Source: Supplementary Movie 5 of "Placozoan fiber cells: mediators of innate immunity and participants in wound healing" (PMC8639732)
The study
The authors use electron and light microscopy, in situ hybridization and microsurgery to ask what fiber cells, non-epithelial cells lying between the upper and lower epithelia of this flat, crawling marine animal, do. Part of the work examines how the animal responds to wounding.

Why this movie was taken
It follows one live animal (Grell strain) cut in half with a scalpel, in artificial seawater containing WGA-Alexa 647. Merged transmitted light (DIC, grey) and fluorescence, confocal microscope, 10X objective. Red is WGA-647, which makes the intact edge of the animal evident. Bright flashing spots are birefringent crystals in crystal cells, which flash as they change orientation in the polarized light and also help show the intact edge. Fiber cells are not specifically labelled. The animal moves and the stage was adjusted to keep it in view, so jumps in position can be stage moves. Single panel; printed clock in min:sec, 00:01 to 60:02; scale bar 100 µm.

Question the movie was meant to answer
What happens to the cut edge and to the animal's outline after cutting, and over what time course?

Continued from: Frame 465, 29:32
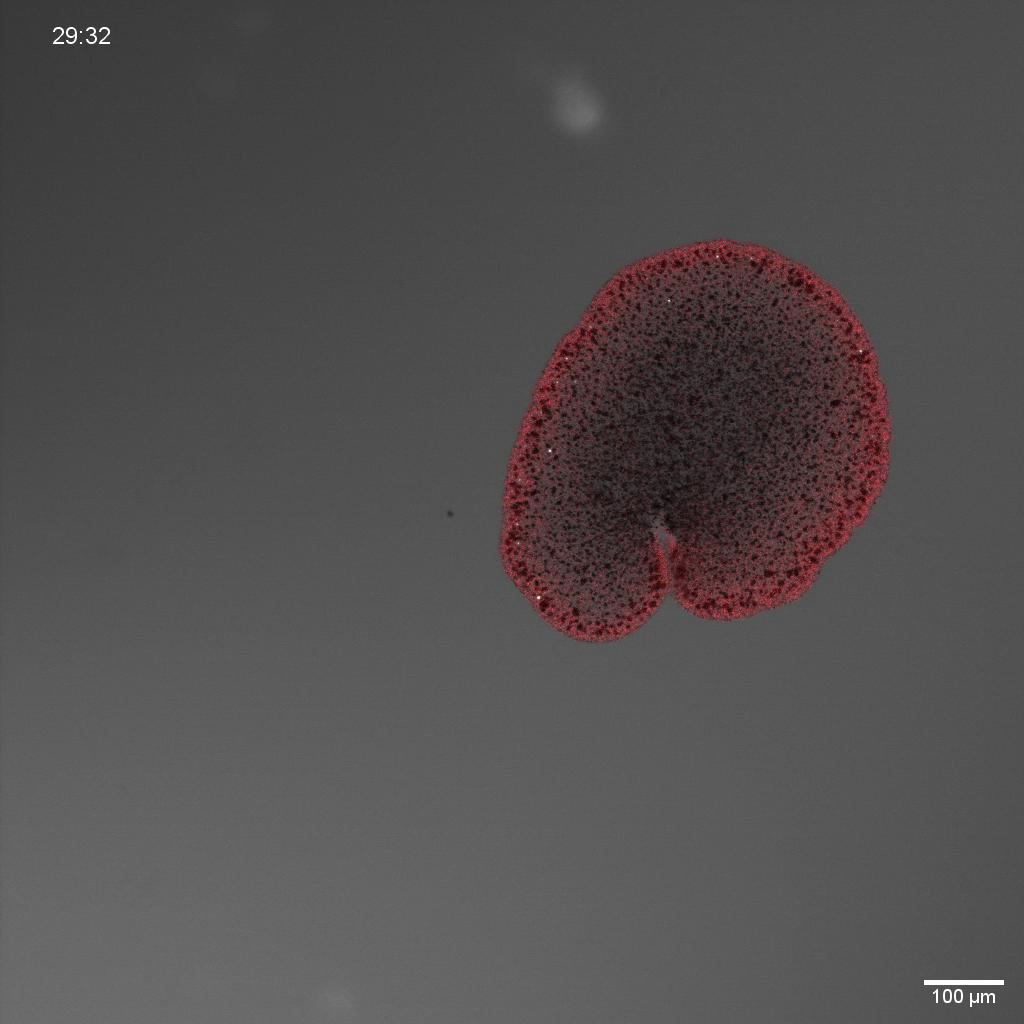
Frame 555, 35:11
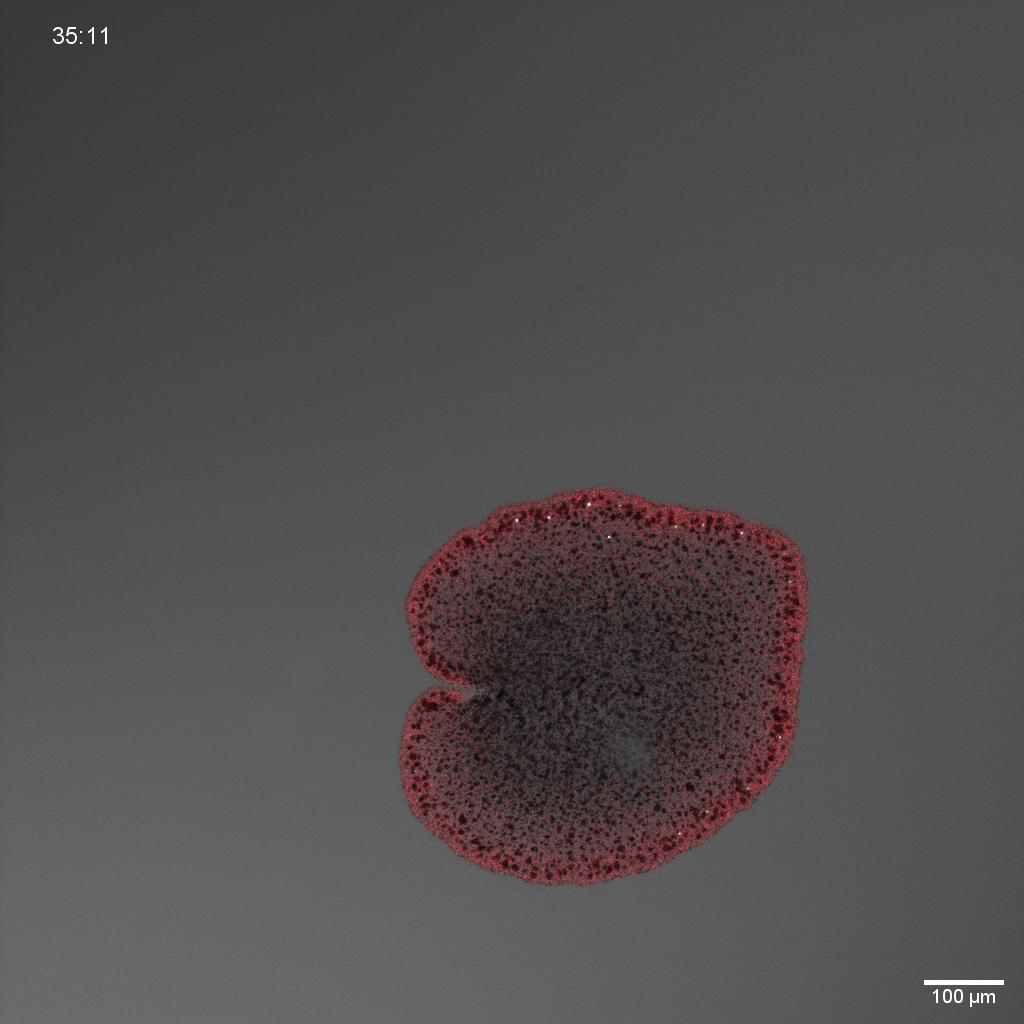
The half-animal keeps its cut margin gathered even when its horns swing wide apart, which is better evidence of lasting shortening than the folded posture at 29:32. The cleft was a long slit at 30:32, opened by 31:24, narrowed at 32:19, and opened into an obtuse notch at 33:19. There the WGA-poor margin spanned only roughly 50–75 µm, against about 100 µm at 26:00. It is now about 30 µm, at the end of a cleft some 90 µm deep lined by native rim.

Dark bodies remain crowded at the notch, consistent with tissue puckered by a contracting margin, though the cells supplying that force are unlabelled. The body still deforms freely, elongating with a waist at 31:24 and rounding up now, so the horns have not fused. The pale interior patch is probably out-of-focus debris rather than a hole, because it stays put while the animal moves across it.

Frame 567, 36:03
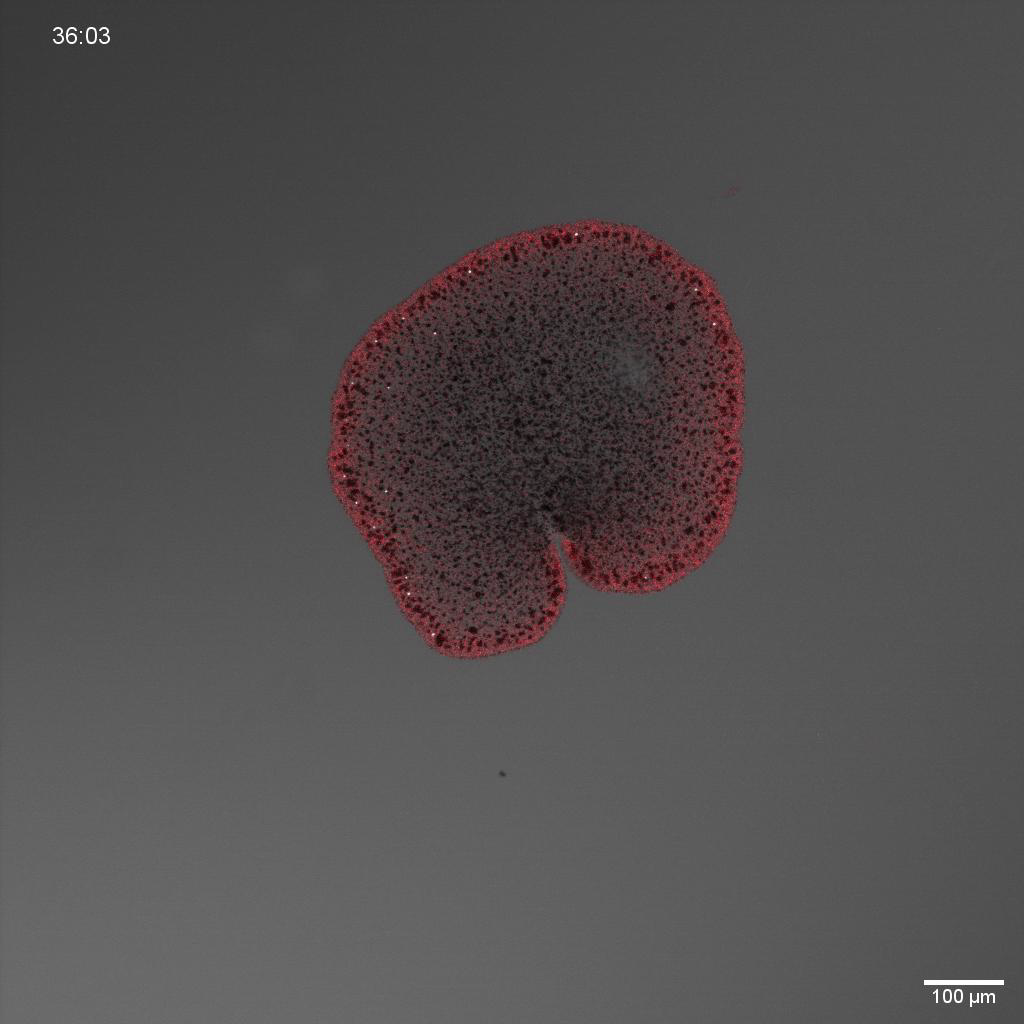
The half-animal keeps its wound puckered to a point while the rest of the body deforms and spins around it. The cleft opened to a notch at 35:33 and a V by 35:40, then narrowed to a slit and has widened slightly now. Even in the V, the WGA-poor margin at its tip spanned only about 20 µm, against 50–75 µm at 33:19, which adds to the case for lasting contraction.

The native rim offers a useful comparison. It buckled into a second notch at 35:40 but smoothed out within about 8 seconds, whereas the wound notch persists in every posture. Something probably holds the wound gathered, such as a shortened or stiffened margin; dark bodies still crowd its tip, but the force-generating cells are unlabelled.

The animal also turned roughly three-quarters of a circle in under a minute, presumably by ciliary traction, and its horns still part freely. The pale patch became visible outside the body at 35:33, confirming that it is not a hole.

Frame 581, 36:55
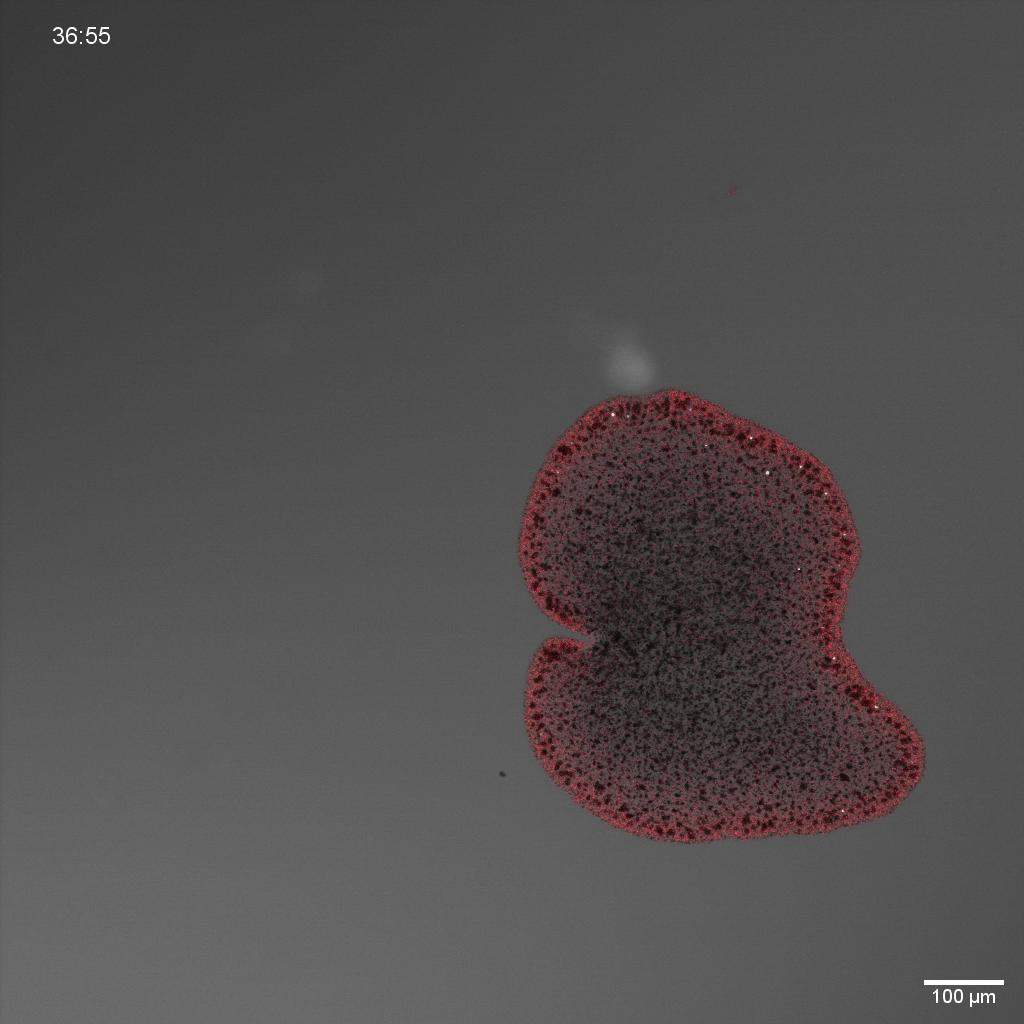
The half-animal now keeps its wound gathered through a deformation that used to stretch it open. By 36:40 the piece had lengthened to about 650 µm, yet the cleft stayed a narrow slit. At 36:55 the opposite native rim is bent sharply inward, whereas at 25:30 folding on that side came with an open wound margin of about 80 µm. This time the WGA-poor tip spans only about 20–25 µm, at the end of a cleft some 65 µm deep lined by native rim. This strengthens the case for lasting contraction or stiffening there, and dark bodies still crowd the tip.

The native rim again shows the contrast: it formed a second notch beside the wound at 36:40, which had flattened by 36:47. The piece also turned, then partly turned back, while gliding past fixed debris, presumably as ciliary traction shifted across the sheet. The cleft's sides remain separate toward its mouth, but they are intact rim; whether the cut edges at the tip have sealed is unresolved.

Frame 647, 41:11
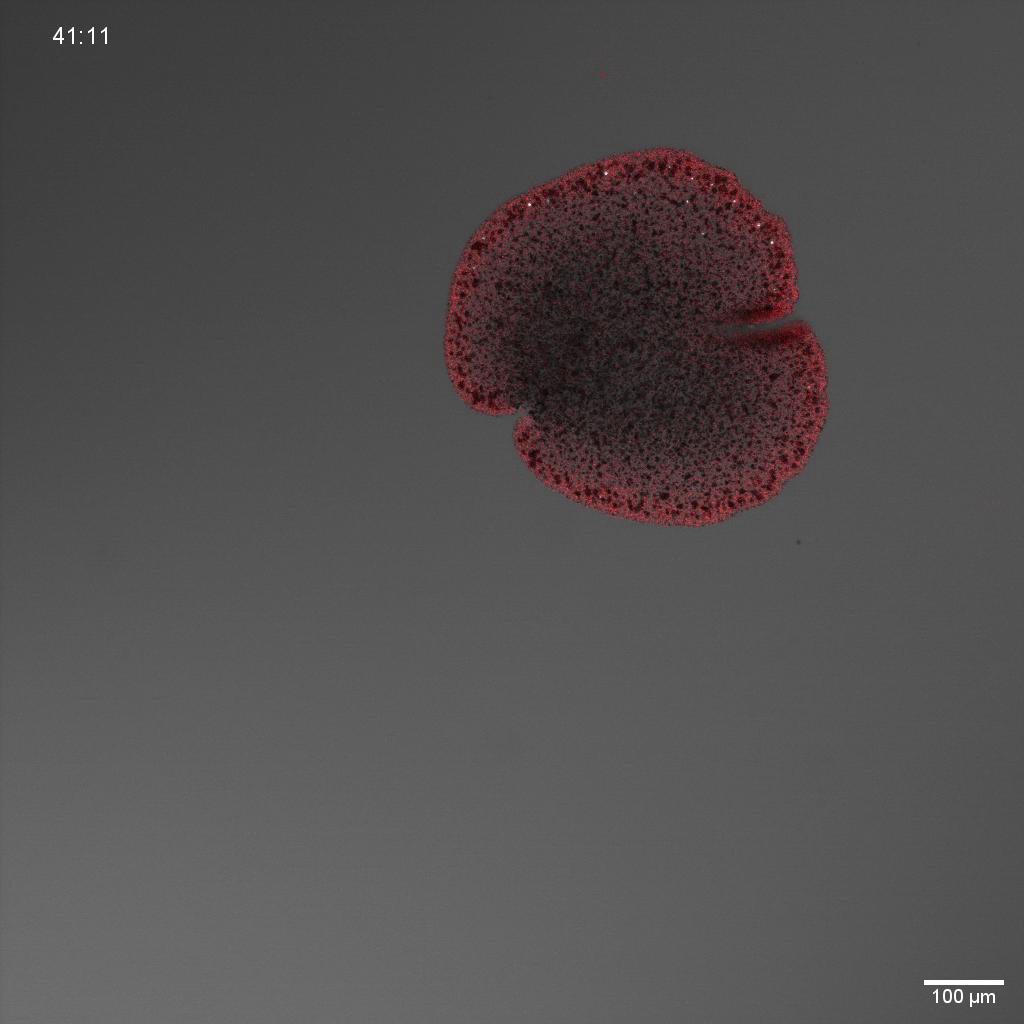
The half-animal now holds its wound as a small pucker while much larger folds come and go in intact rim. The cleft was a slit at 37:43, curled at 38:24, pleated along one horn at 39:01 and narrow in a nearly oval body at 39:50. By 40:34 it was a shallower notch with dark bodies at its tip. At 41:11 the wound is the notch only about 25–30 µm deep, against 65 µm at 36:55: dark tissue crowds it, crystal-bearing rim lies across from it, and it can be followed through the animal's rotation to the single notch left at 41:37.

The cleft opposite, over 100 µm deep, has intense WGA on both lips, so it is a new buckle in native rim, probably with layers tilted or stacked; by 41:37 it had gone. The wound cleft itself was much deeper than this between 39:24 and 39:57, so its depth mainly follows how the horns are folded, while the WGA-poor tip stays short throughout. A pale gap remains at the mouth, between two stretches of native rim, and any seal at the tip is unproven.

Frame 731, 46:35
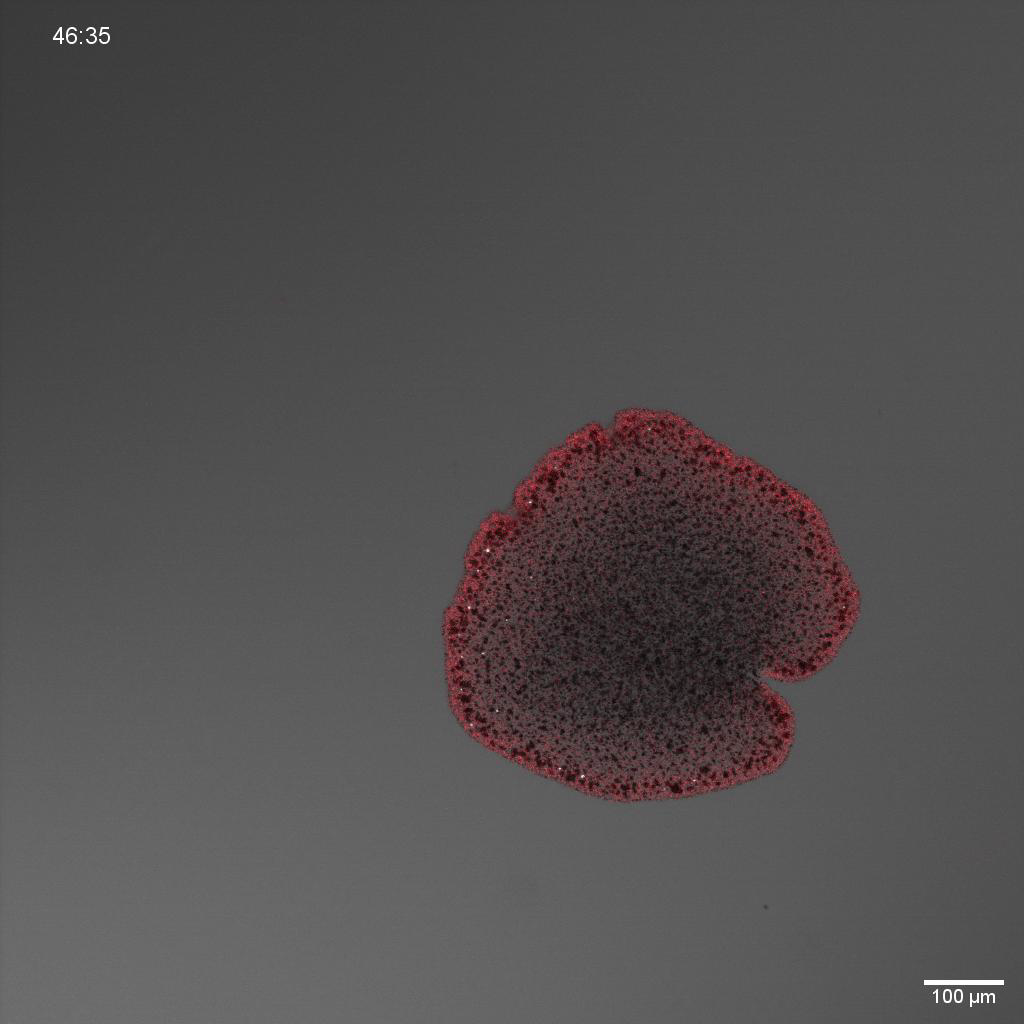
The half-animal now spreads its horns and lengthens without pulling its wound back open. At 45:36 the body reached roughly 680 µm, well short of the 950 µm it reached at 04:18, and the horns spread into an obtuse notch, yet the WGA-poor edge at its apex was only about 15–20 µm. At 17:45 a body of similar length carried a margin of over 200 µm, so lasting shortening is the better reading. At 46:35 the edge spans about 20–25 µm, and dark inclusion-bearing tissue still reaches it.

The notch deepened to over 100 µm at 44:43 and is about 50 µm now, so depth still tracks horn posture. By contrast, the small pleats in the opposite rim now carry bright WGA on both sides, as expected for folded native rim.

The wound swept about three times around the animal's centre, counterclockwise as viewed, between 42:59 and 46:05, roughly one turn a minute. The spin was probably driven by cilia acting unevenly across the lower epithelium. The horns still part freely, and a seal at the tip remains unproven.

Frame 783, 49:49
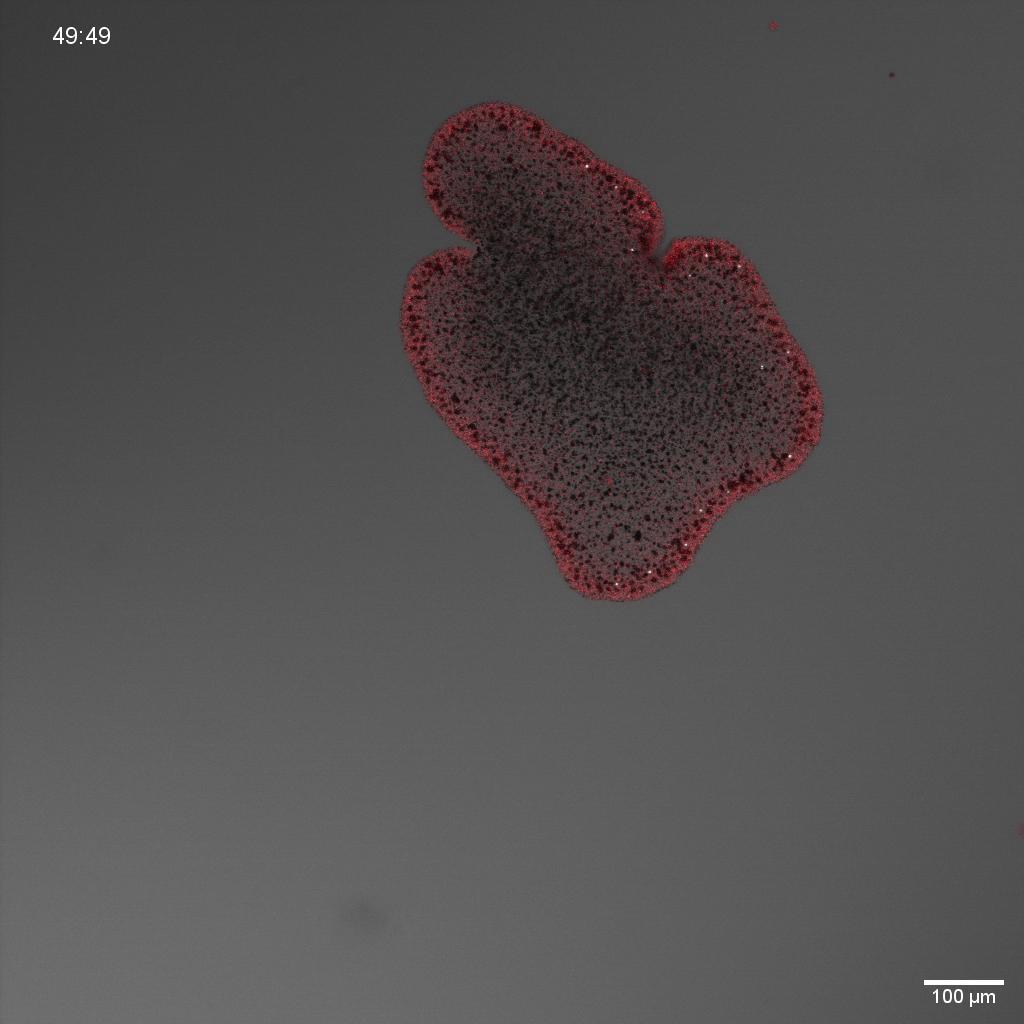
The half-animal stretches its wound open again, then gathers it. A long slit at 47:12 opened into a notch by 47:42, and at 48:12 the body was over 700 µm long and the WGA-poor margin spanned roughly 70 µm. By 48:42 it had been drawn back into the end of a slit over 100 µm deep. Recovery within 30 seconds suggests elastic recoil or active contraction, so the shortening is real on average but not locked in. At 49:19 the body was pulled out still further, to about 830 µm, yet only some 40 µm of WGA-poor edge showed at the apex of a wide V. Body length alone therefore does not set how far the wound opens; the direction of pull or the margin's own contraction must matter too.

While stretched, the margin carried dark bodies right at its edge, some apparently protruding. These could be inclusion-bearing cells bulging from puckered tissue or not yet covered by epithelium, so a complete seal at this stage is doubtful.

Now the wound is the notch where dark tissue meets the edge, about 20 µm across at its tip. The opposite notch, with crystals and intense WGA, is buckled native rim, and the two pinch the body into a waist.

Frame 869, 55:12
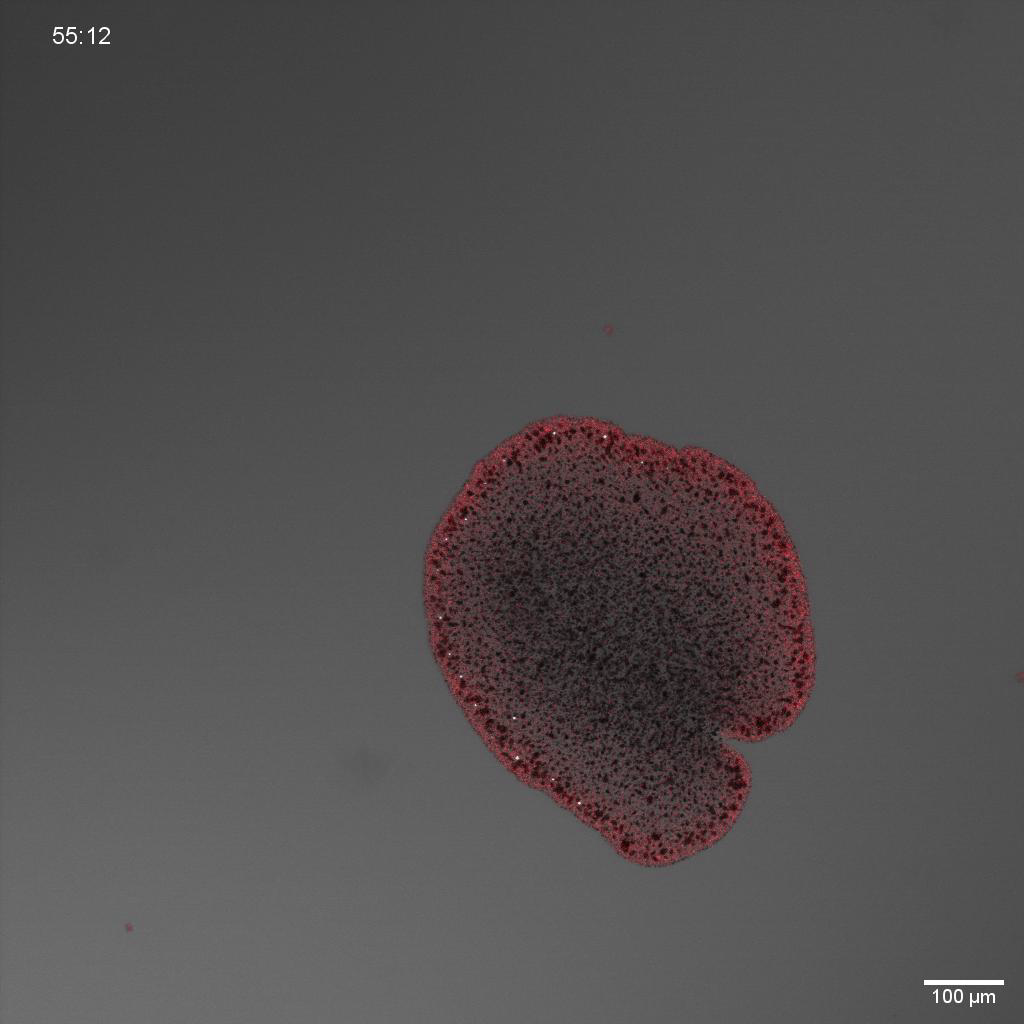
The half-animal stretches hard and again keeps its wound short, then becomes compact. At 50:33 the body lengthened to about 820 µm with the horns spread wide, but the WGA-poor edge at the apex was only some 30–45 µm long, against about 70 µm at 48:12 in a shorter body. This is better evidence for lasting shortening than any bent posture. At 52:28 the body was still about 670 µm long, with the wound edge near the apex of a notch. By 53:28 the horns had swung back around a narrow cleft, and the body was compact by 54:20. The wound is now about 20 µm across at the end of a cleft some 50 µm deep.

The buckle in the opposite rim was gone by 50:41, and another step in native rim at 52:28 flattened within a minute, while the wound notch survived every change of shape. Dark inclusion-bearing tissue still reaches its tip, consistent with sustained puckering by unlabelled cells. The walls of the cleft are now WGA-rich native rim almost to the tip, so their parting no longer tests the cut edges, and whether those have joined is not shown.

